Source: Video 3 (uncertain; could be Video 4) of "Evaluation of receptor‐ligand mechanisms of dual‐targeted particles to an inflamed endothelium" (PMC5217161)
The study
The authors coat 500-nm fluorescent polystyrene spheres with set densities of one or two ligands, sialyl Lewis A (sLeA, binds selectins) and anti-ICAM1 antibody, and test how ligand density and mix affect their interaction with inflamed vessel walls.

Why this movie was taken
It is an intravital fluorescence recording of a mesenteric vein (chosen veins 100-200 µm wide) in an anaesthetised 3-4-week-old female C57BL/6 mouse. TNF-alpha was applied topically to inflame the vessel; particles were injected by tail vein 3 min later and imaged for up to 5 min. Green is particle fluorescence; the vessel is not separately labelled. Particle C carries about 20,000 sLeA sites/µm2 only; particle F about 5,000 each of sLeA and anti-ICAM1. Single panel, 25x oil objective. The stated recording interval is 10 ms, but the movie's playback timing is not given; no clock or scale bar.

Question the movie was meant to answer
How do the injected particles behave in the inflamed vein over time?

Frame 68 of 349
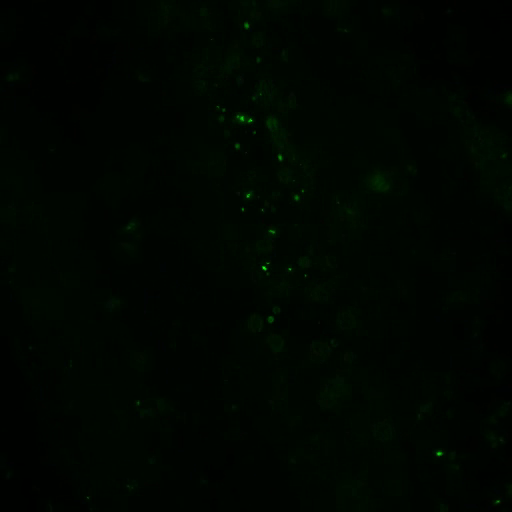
In this inflamed mesenteric vein, the endothelium is the capture surface and the injected 500-nm spheres act as simplified leukocytes. TNF-alpha activates the endothelial cells, which display selectins and ICAM1 on the lumen. In venules generally, selectin bonds form and break fast enough to slow a passing leukocyte into rolling, and integrin binding to ICAM1 then holds it. Here sLeA stands in for the selectin ligand, and anti-ICAM1, if this is the dual-coated particle, for the firm grip. So soon after TNF-alpha, P-selectin released from endothelial stores, partly by the surgery itself as in other exposed mouse venules (PMC4396399), and basal ICAM1 are probably the main targets, since E-selectin synthesis takes hours. Blood flow opposes these bonds, and spheres of 500 nm or less tend to stay among the red cells rather than reach the wall (PMC8059934).

Particles have already reached this vascular bed. Several dozen lie in a loose, elongated band, probably along the vein, although its unlabelled wall cannot be traced. Many are compact points rather than streaks, which fits slow or arrested particles at the wall, but one frame cannot separate adhering, rolling and free ones. The brighter clumps could be neighbouring captured spheres, aggregates or spheres carried on leukocytes, which bear L-selectin. Pale discs and rings are probably particles above or below focus, so binding at other depths is undercounted.

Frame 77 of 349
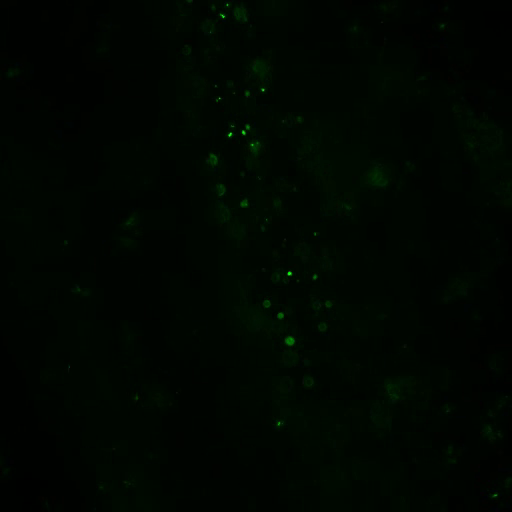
The vein is carrying most of these particles through rather than holding them. Most in-focus points rearrange from image to image, so they are mostly in transit, free or briefly tethered. Their compact shape was therefore weak evidence for arrest, as a short exposure could freeze moving spheres. Few individual paths can be followed, so flow speed remains unresolved.

A few particles do appear to be held or slowed. Partway along the band, one slightly defocused disc persists throughout, and a second appears beside it and stays. After allowing for tissue motion, both creep the same way along the band by one to two of their own widths, mostly in the later images. This fits slow rolling on endothelium outside the focal plane, with selectin bonds failing and re-forming; ICAM1 could add grip if this is particle F. Carriage on a slow leukocyte is also possible. A faint in-focus point farther along barely moves, so small spheres can hold too.

The steady blurred patches outside the band could be trapped particles or autofluorescent tissue.

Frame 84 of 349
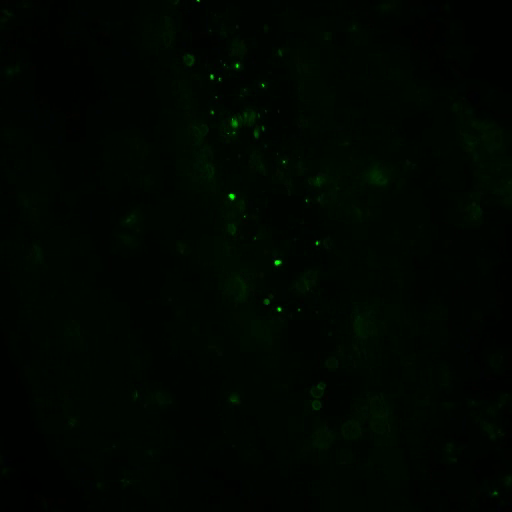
The vein wall is adding a few particles to its captured population while most of the load still passes. One particle comes to rest among the moving ones about midway through this interval, keeps its place through the last images and shifts only slightly with the tissue. In venules, a few load-bearing selectin bonds can stop a particle this small; a firmer ICAM1 grip is possible only if this is particle F.

The earlier pair is still held. One disc moves little more than the tissue, but its neighbour creeps further in one consistent direction and sharpens into a compact spot. A third persistent particle, further along the band, creeps the same way. This favours slow rolling by bond turnover, probably downstream, though uneven tissue motion or carriage on crawling leukocytes could also explain it.

The remaining points still rearrange from image to image, so capture remains the exception. Too few particles can be followed to give an adhesion rate or identify the ligand.

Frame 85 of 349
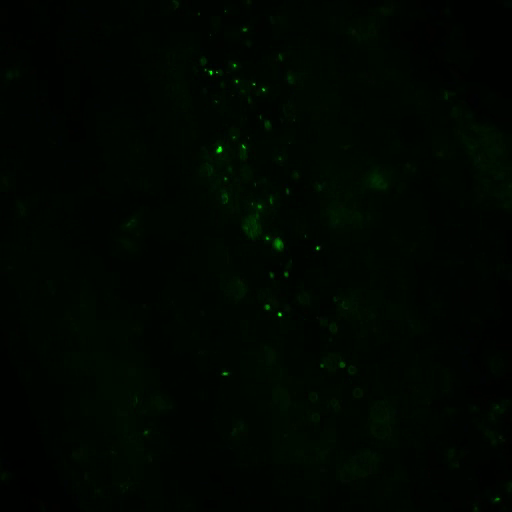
The vein is again sorting its particles into a small held group and a much larger passing one. The established close pair and a solitary particle beside the band all survive this single-frame step, moving by about the same amount and in the same direction as the blurred tissue outside the band. Tissue motion, perhaps from breathing or pulsation, explains that displacement, so this step adds no support for rolling, though it is too short to exclude slow creep. Their bonds, most simply sLeA to selectin, are holding against flow.

Two or three other points nearer one end of the band shift in the same way and may also be tethered, but chance replacement by passing particles is possible.

The brightest clumps do not stay: both bright ones are gone from their places, and other clumps and large defocused discs appear elsewhere. These are probably aggregates or particle-bearing blood cells in transit, so brightness does not indicate adhesion. One step traces no path, so it adds nothing on speed or flow direction.

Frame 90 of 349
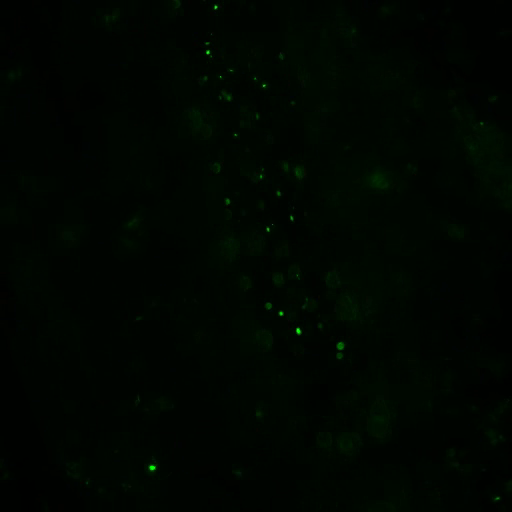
The endothelium is now probably supporting slow rolling as well as arrest. Two or more particles along one margin of the band, a compact bright one and a defocused disc, can be followed throughout. Both advance toward the end of the band away from the close pair, much farther than the tissue shifts. They slow midway and move faster at the end, as expected if selectin bonds form ahead and break behind, though pulsing flow or carriage on rolling leukocytes could do the same. Their direction matches the earlier creep of the held particles, so it is probably downstream.

The close pair keeps its spacing and moves only with the tissue, so neither particle rolled detectably relative to the other here. Two points near the far end also hold. The solitary particle beside the band stays for two more images, then vanishes and does not return, so its bonds probably failed, though loss of focus is possible. Such reversible binding suits sLeA but does not exclude particle F. Most other points still pass.

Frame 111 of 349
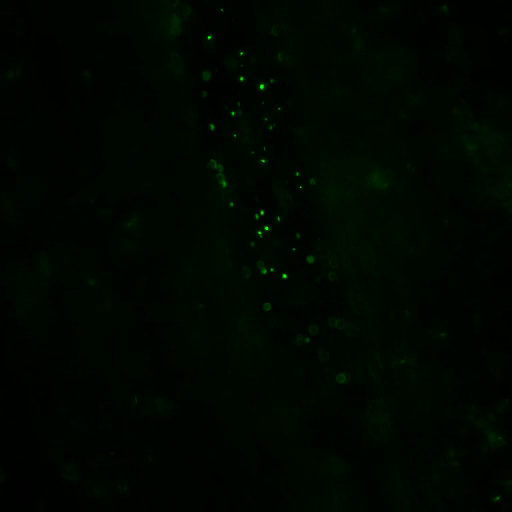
The endothelium is holding a small scattered set of particles, including in-focus spheres, and letting one of them go. Two compact particles inside the band and a disc near one end remain at their sites throughout, displaced only with the tissue. Such arrest suggests that several selectin bonds share the load, with ICAM1 helping only if this is particle F.

The disc's compact neighbour holds until about frame 101, then steps past the disc over the next few images and leaves in the direction proposed as downstream. Its bonds therefore failed, and it rolled away rather than dropping out of focus.

One held compact particle gains close neighbours midway and later looks brighter, perhaps from local accumulation or better focus.

Along one margin, a pair persists through the middle of the interval, and a chain of discs lies there at the end. This could be recruitment to a favourable stretch of endothelium or particle-bearing leukocytes at the wall. Most other points still turn over, and their fluctuating number probably reflects uneven delivery and focus.

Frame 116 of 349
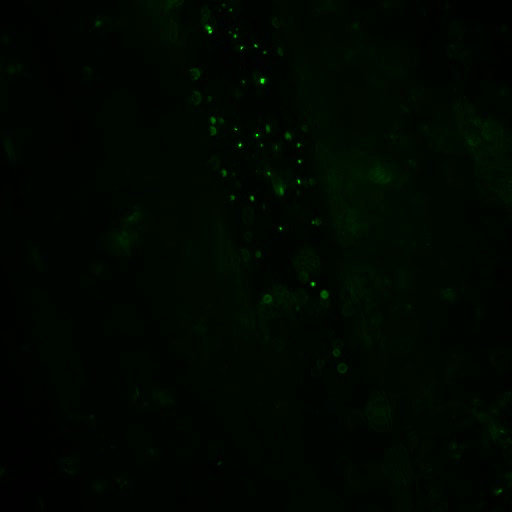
The endothelium is holding a small, scattered set of particles against flow while most of the load still passes. The bright particle inside the band, at least two compact ones along one margin, and the discs farther along all move essentially with the tissue, so their bonds probably last throughout.

The chain of discs on that margin was not stable accumulation. It loosens at once, leaving one compact particle that creeps slightly beyond the tissue shift. Another disc, probably from this group, moves along the margin in the direction proposed at frame 90, then slows in successive steps beside a held particle. Progressive braking fits additional selectin bonds forming at the wall, although slower local flow or a rolling leukocyte carrier would look similar.

Near the far end, a disc appears next to a held one and stays, so capture continues or a wall-bound particle came into focus. The bright particle gains a neighbour in only one image, favouring passage over local build-up there. Nothing here distinguishes sLeA-only from dual-ligand adhesion.

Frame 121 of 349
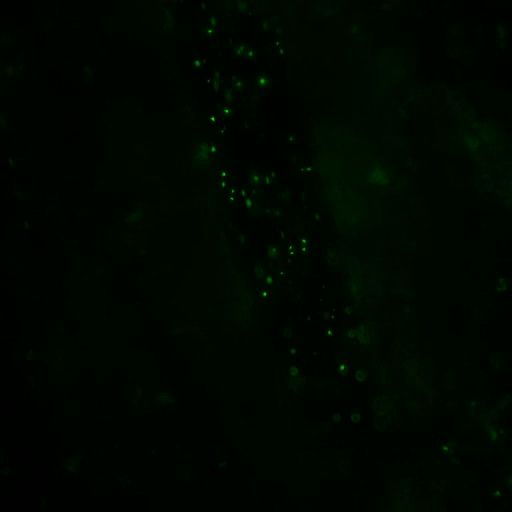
The endothelium along one margin of the band is gathering a small row of captured particles. Three held ones keep their places throughout, while another settles beside one of them about a third of the way through and stays. A close double spot at a third site appears soon after, though sharper focus could simply have resolved two spheres already there. Such clustering suggests a stretch rich in accessible selectin or with gentler local flow, and revives the recruitment idea that the dispersing chain had weakened.

The bright particle inside the band and one far-end disc also remain bound. That disc's neighbour holds at first, then leaves its site, so its adhesion was probably reversible. Another long-held disc sharpens into a compact spot with only slight displacement, so disc and point can be the same particle at different focus.

One particle near the row appears to advance in small steps toward the bright particle's end, slowly and then faster, as expected for rolling on turning-over bonds. Most others still pass, and neither coating is favoured.

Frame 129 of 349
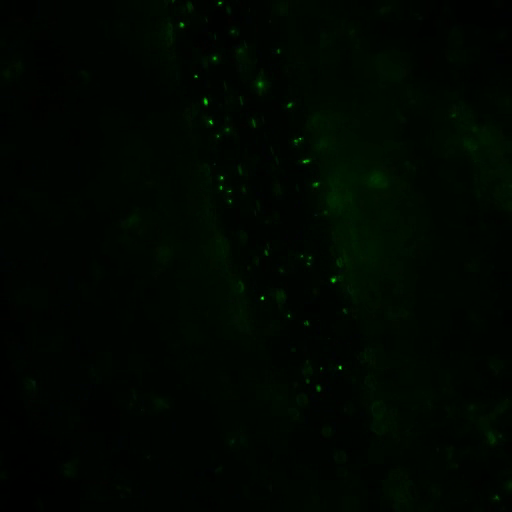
The vein wall now supports both firm arrest and slow rolling, while faster flow carries other particles between. Short streaks lie along the band's axis in its interior at the end, whereas compact particles line both margins, as expected if centre-stream spheres outrun those slowed at the wall.

The clearest roller is a close doublet on the margin opposite the row. It travels toward the bright particle's end, quickly at first and then in smaller, uneven steps, even as the tissue drifts back. Bonds forming ahead and breaking behind would brake it this way, though pulsing flow or a leukocyte carrier could too. The direction agrees with the frame 121 stepper, so it is probably downstream.

The row of four stays bound throughout, as do the bright particle and several others. Further up the row's margin, a new particle stops near a held one early on and remains. Extra neighbours elsewhere leave within a few images, so recruitment is often transient. Stable and reversible binding coexist, favouring neither coating.

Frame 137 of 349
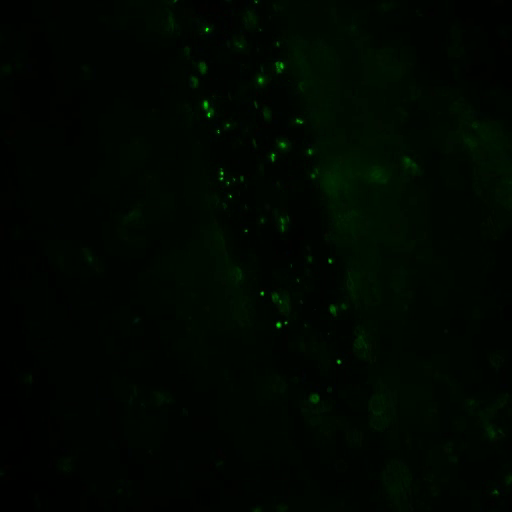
The two margins of the vein now behave differently: one mainly holds particles, while the opposite one works as a rolling lane. On the rolling side, at least two particles behind the frame 129 doublet advance toward the bright particle's end, many times farther than the tissue drifts. The doublet leads them, speeding up midway before its identity becomes uncertain. Their shared direction and unequal steps fit selectin bonds turning over independently under flow, and strengthen that direction as downstream, though leukocyte carriers remain possible.

Across the lumen, the bright particle, several spheres near it and the outer members of the row stay bound. The two inner members creep toward the leading one, so I should not have called the whole row firmly arrested. A bright clump reaches the row but is soon gone, showing that contact need not produce capture.

Local selectin density or wall shear might separate the two behaviours; unequal focus could exaggerate the contrast. Rolling fits sLeA, but dual-ligand particle F remains possible.

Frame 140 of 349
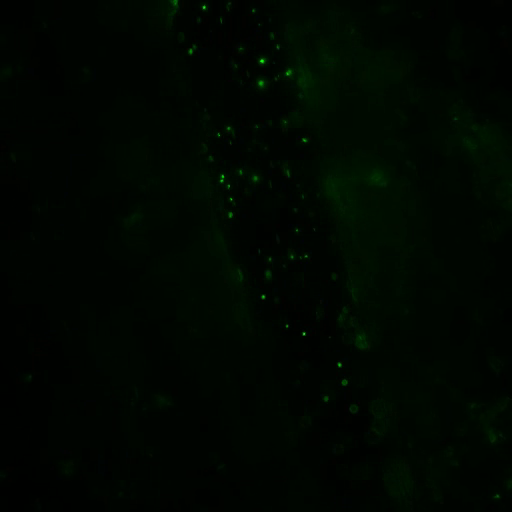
The vein's two margins keep their different jobs: one holds particles while the other lets them roll. On the rolling side, a doublet and a single particle behind it both advance toward the bright particle's end even as the tissue drifts the other way. They slow together midway; then the doublet makes a large jump while its follower barely gains. Shared flow pulses could explain the common slowing, but the unequal last step suggests selectin bonds failing independently on each, unless local shear differs or each rides its own leukocyte.

Opposite, the lower members of the row keep their spacing and shift only with the tissue, so their earlier creep has paused. A spot appears at the row's upstream end in the last image, too late to call captured.

The bright particle stays bound. A second, probably from midstream, comes close to it and then travels less, perhaps a new tether. A bright neighbour near the far end leaves at once while its companion holds, so capture remains selective.

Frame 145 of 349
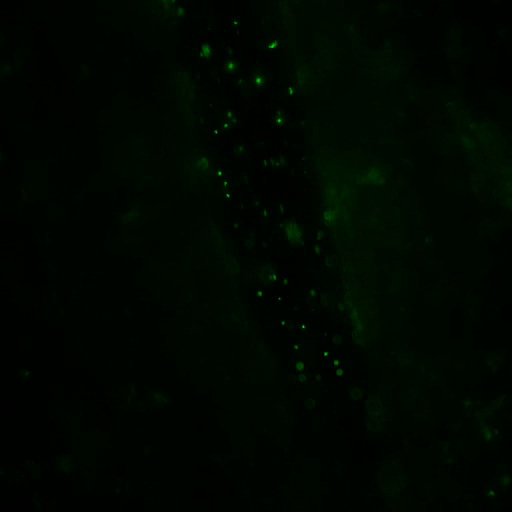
The endothelium on the rolling side is releasing particles one by one rather than all together. The doublet advances fastest in the middle of the interval, then slows. Its follower barely gains at first, then probably makes two large steps as the doublet brakes, although another sphere beside it just beforehand makes its identity less certain. These opposed rhythms weaken shared flow pulses as the main cause and favour selectin bonds failing independently, though local shear or leukocyte carriers remain possible.

Near the far end, a disc closes in on its bound compact neighbour in small downstream steps. Because both share the tissue's motion, this is good evidence of slow rolling.

Across the lumen, three row members stay bound, but the spot at the row's upstream end is lost from its site, so its contact was probably brief. The bright particle also holds, while the suspected new tether beside it leaves at once. Several spheres gather near the far end only in the last images, too late to call captured.

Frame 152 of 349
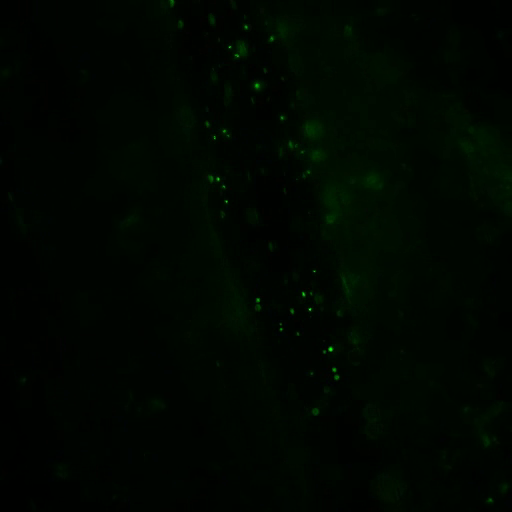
The endothelium keeps adding to the row while particles opposite it roll on. A defocused disc arrives just upstream of the row midway through, then keeps its spacing from the nearest member and moves only with the tissue, so several bonds probably hold it. The three established members remain; the middle one edges toward the leading one, suggesting slow bond turnover beneath apparent arrest. The pair downstream of the row and the bright particle are also held.

Along the opposite margin, large blurred spots advance downstream, slowly, then faster, then almost stopping, with two still gaining slightly as the tissue drifts upstream. Such braking fits new selectin bonds resisting flow; their size probably reflects defocus, though leukocyte carriers remain possible. Downstream of them, beyond the bright particle, a particle held for many images probably begins to slip at the end.

Near the far end, the rolling disc stops beside its bound neighbour, and the two keep a fixed spacing, so that roll ended in arrest. The other spheres gathered there are mostly gone in the next image, so they were passing rather than captured. Nothing separates sLeA-only from dual-ligand adhesion.

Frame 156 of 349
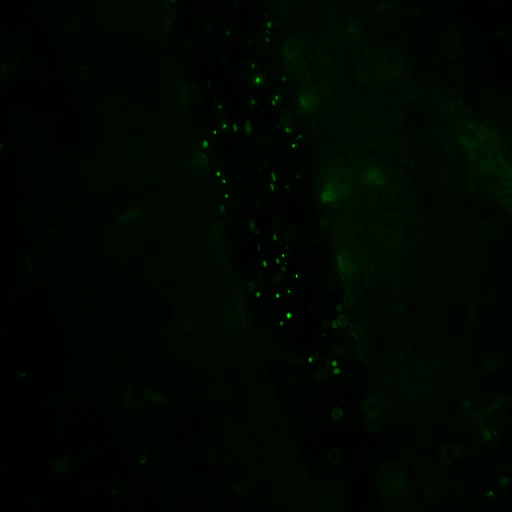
The vein's holding margin is not purely a holding lane, so I drew the contrast between its two sides too sharply at frames 137 and 140. A defocused disc abreast of the row's leading particle slips downstream, nearly stops relative to the row, then is probably the disc much farther along in the last image. Stop-and-go travel fits a particle rolling on a few selectin bonds until they fail, though replacement by a similar disc or a leukocyte carrier is possible. The established row members and the disc upstream of them shift only with the tissue, so firmer adhesion persists within the same stretch of wall.

Opposite, one large blurred spot advances well beyond the tissue, then slows almost to its pace, consistent with new bonds forming. Beyond the bright particle, the particle that had begun to slip probably stops again a short way downstream, as expected when released bonds are replaced.

The bright particle, the pair downstream of the row and the far-end close pair also hold. One held particle loses its touching companion immediately, while axial streaks show continuing midstream transit. Both coatings remain possible.

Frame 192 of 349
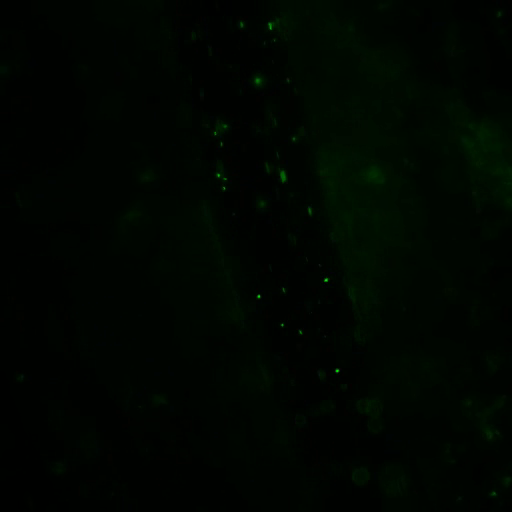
The endothelium now shows a bond-by-bond contrast within a single row. The leading member moves only with the tissue, the middle one closes on it gradually, and the trailing one holds for half the interval, advances downstream once, then stops again nearer the others. Partial bond failure followed by new selectin bonds would produce that step. Shared flow alone would not move these neighbours so differently.

On the opposite margin, a compact particle keeps nearly the same spacing from the row's leader after the first images, so my rolling lane also supports sustained arrest.

The bright particle and the pair downstream of the row stay bound. The disc upstream of the row disappears early, and one of the far-end close pair is later lost while its companion remains, suggesting reversible adhesion unless focus hid them. Passing particles fall from about 50 to about 30 per image while the bound ones remain visible, so delivery from the circulation is probably declining. Neither coating is favoured.

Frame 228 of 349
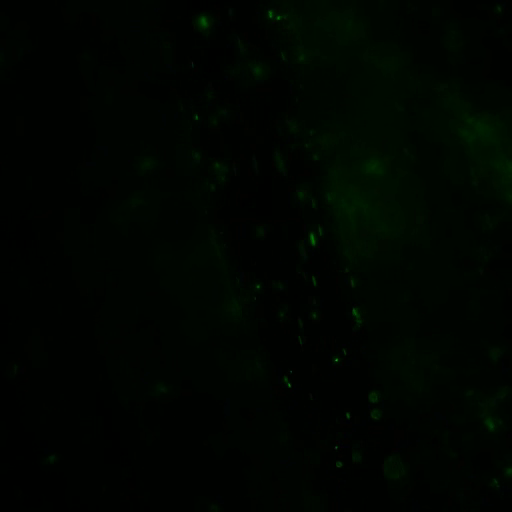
The endothelium now shows mainly durable adhesion. The row's trailing member, which stepped in the last interval, has stopped, and all three keep their spacing through most of this one, shifting only with the tissue. Rolling can evidently end in arrest, probably once enough selectin bonds share the load.

The bright particle, three others toward the upstream end and the compact particle opposite the row also hold. Turnover has not ended: just downstream of the row's neighbouring pair, a new particle slows over a few images and stays, and one member of that pair later slips forward slightly and stops.

A chain of particles appears along the opposite margin early on, but most have left those sites by the next image, so arrival there rarely becomes capture. A fourth spot beside the row is equally brief.

Late on, the row, the pair and several other held particles blur at their sites, indicating a focus change rather than bond failure. Axial streaks show continuing transit, but passing particles remain fewer than before frame 156, so delivery is reduced rather than stopped. Particles newly clear near the upstream end cannot yet be called captured, and neither coating is favoured.

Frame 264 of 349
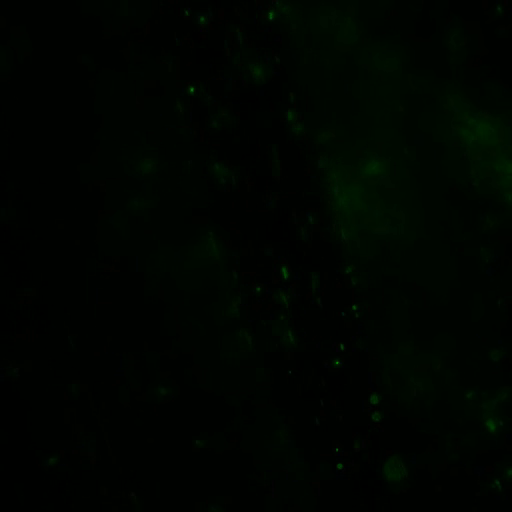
The endothelium is holding an established set of particles and brings one more roller to rest. On one margin a tight cluster of three and, within the band, several compact particles and two neighbouring discs keep their sites, shifting only with the tissue. Their bonds probably share load and re-form quickly enough to resist flow.

On the opposite margin, a compact particle advances downstream in small steps over about twenty images, closes on the single particle held there and stops against it near frame 246. This makes the close pair seen late in the interval. Gradual approach followed by arrest fits selectin bonds turning over and then accumulating, though a leukocyte carrier is possible.

The cluster sharpens and then blurs, and the pair also blurs for a time, so focus shifts unevenly across the vein. This probably exaggerated my earlier contrast between holding and rolling margins.

Other arrivals mostly fail to stay: bright particles on one margin are gone by the next image, and a third disc beside the held discs is equally brief. Axial streaks continue, but passing particles are now sparse. Durable adhesion by itself does not separate sLeA-only from dual-ligand particles.

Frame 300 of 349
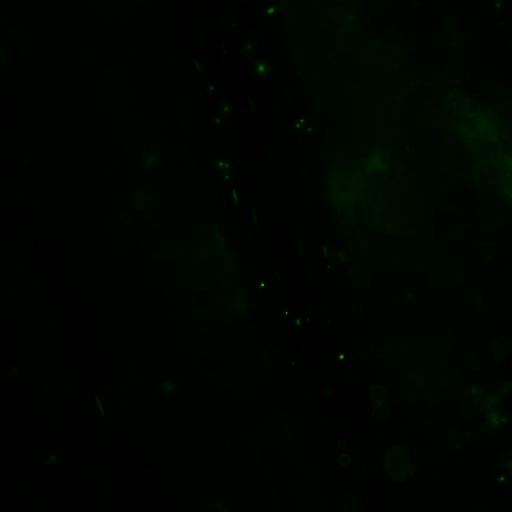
The endothelium keeps its established particles and brings another roller to rest. On the margin opposite the tight trio, a compact particle closes on the bound pair from behind at a fairly steady pace from about frame 276, brakes near 288 and stays beside it. The pair itself shifts only with the tissue, so this advance, in the downstream direction proposed earlier, fits selectin bonds turning over and then accumulating; a leukocyte carrier remains possible. Another neighbour that arrives there with it leaves within a few images.

The trio, the bright particle and two compact spheres inside the band stay bound. On the trio's margin, a small particle farther downstream probably slips one short step late in the interval and holds again, though a new arrival taking its place would look similar. Discs near the upstream end become pale rings while downstream particles sharpen, so focus moved without evident detachment. Several compact particles on the upstream part of the pair's margin fade, leaving release or defocus unresolved.

Axial streaks show delivery continuing at a low rate. Isolated streaks also appear beside the band, perhaps in a neighbouring microvessel. Neither coating is favoured.

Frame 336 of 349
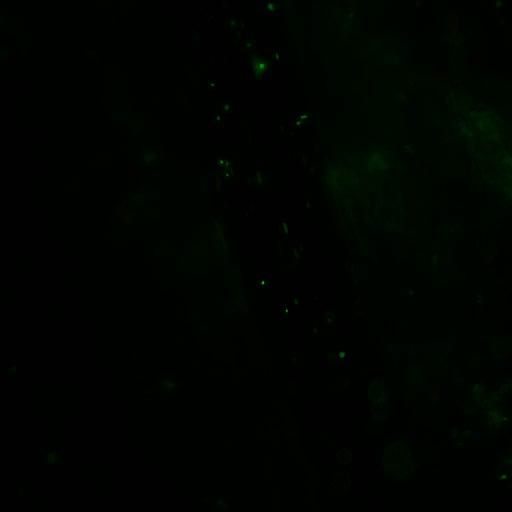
The particle that joined the bound pair is still rolling slowly rather than locked in place, so its arrest by frame 300 was only a pause. It creeps alongside the pair toward the leading member, nearly pauses in the middle of the interval, then steps closer until the two merge into one elongated spot from about frame 328. The two original members keep their spacing while the tissue sways back and forth, so the movement is the newcomer's own. Its downstream course fits selectin bonds failing and re-forming, although carriage on a crawling leukocyte remains possible.

On the opposite margin, all three members of the tight trio keep their spacing throughout and move only with the tissue. The same vein therefore supports firm arrest on one side and slow rolling on the other at the same moment. The bright particle and several upstream spheres also hold.

A bright blurred sphere beside the rolling particle's group is gone by the next image, and axial streaks show continuing transit. Slow rolling and arrest still coexist, which sLeA alone could support, but particle F is not excluded.

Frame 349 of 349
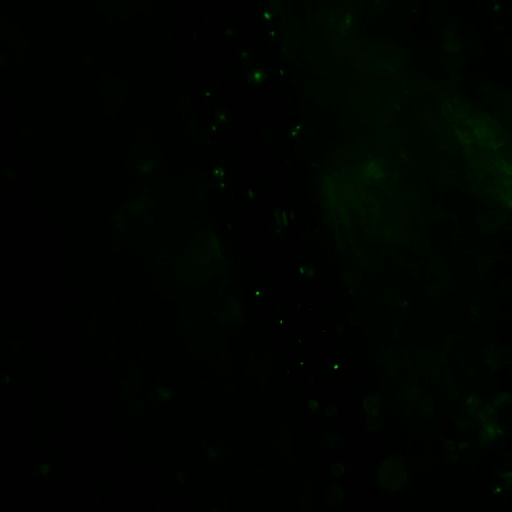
The endothelium lets the slow roller beside the bound pair go. That particle passes the pair's leading member instead of stopping there, separates ahead of it in lengthening steps toward the bright particle's end, and is gone from the site by mid-interval. The last load-bearing selectin bonds probably failed faster than new ones formed, although I cannot follow the particle afterward. Its stay of about fifty images was therefore reversible adhesion. The two members it left keep their spacing and move only with the tissue, so this was a failure of one particle's adhesion rather than a flow surge stripping the wall.

Opposite, the tight trio stays bound, as do the bright particle and the compact spheres toward the upstream end. A bright sphere in midstream appears in one image only, and axial streaks persist to the end, though far fewer particles pass than earlier.

The inflamed vein thus ends with a captured population that outlasts most of the passing load, occasional reversible rolling and sparse continuing transit. sLeA-selectin binding could explain all of this, but particle F remains possible.

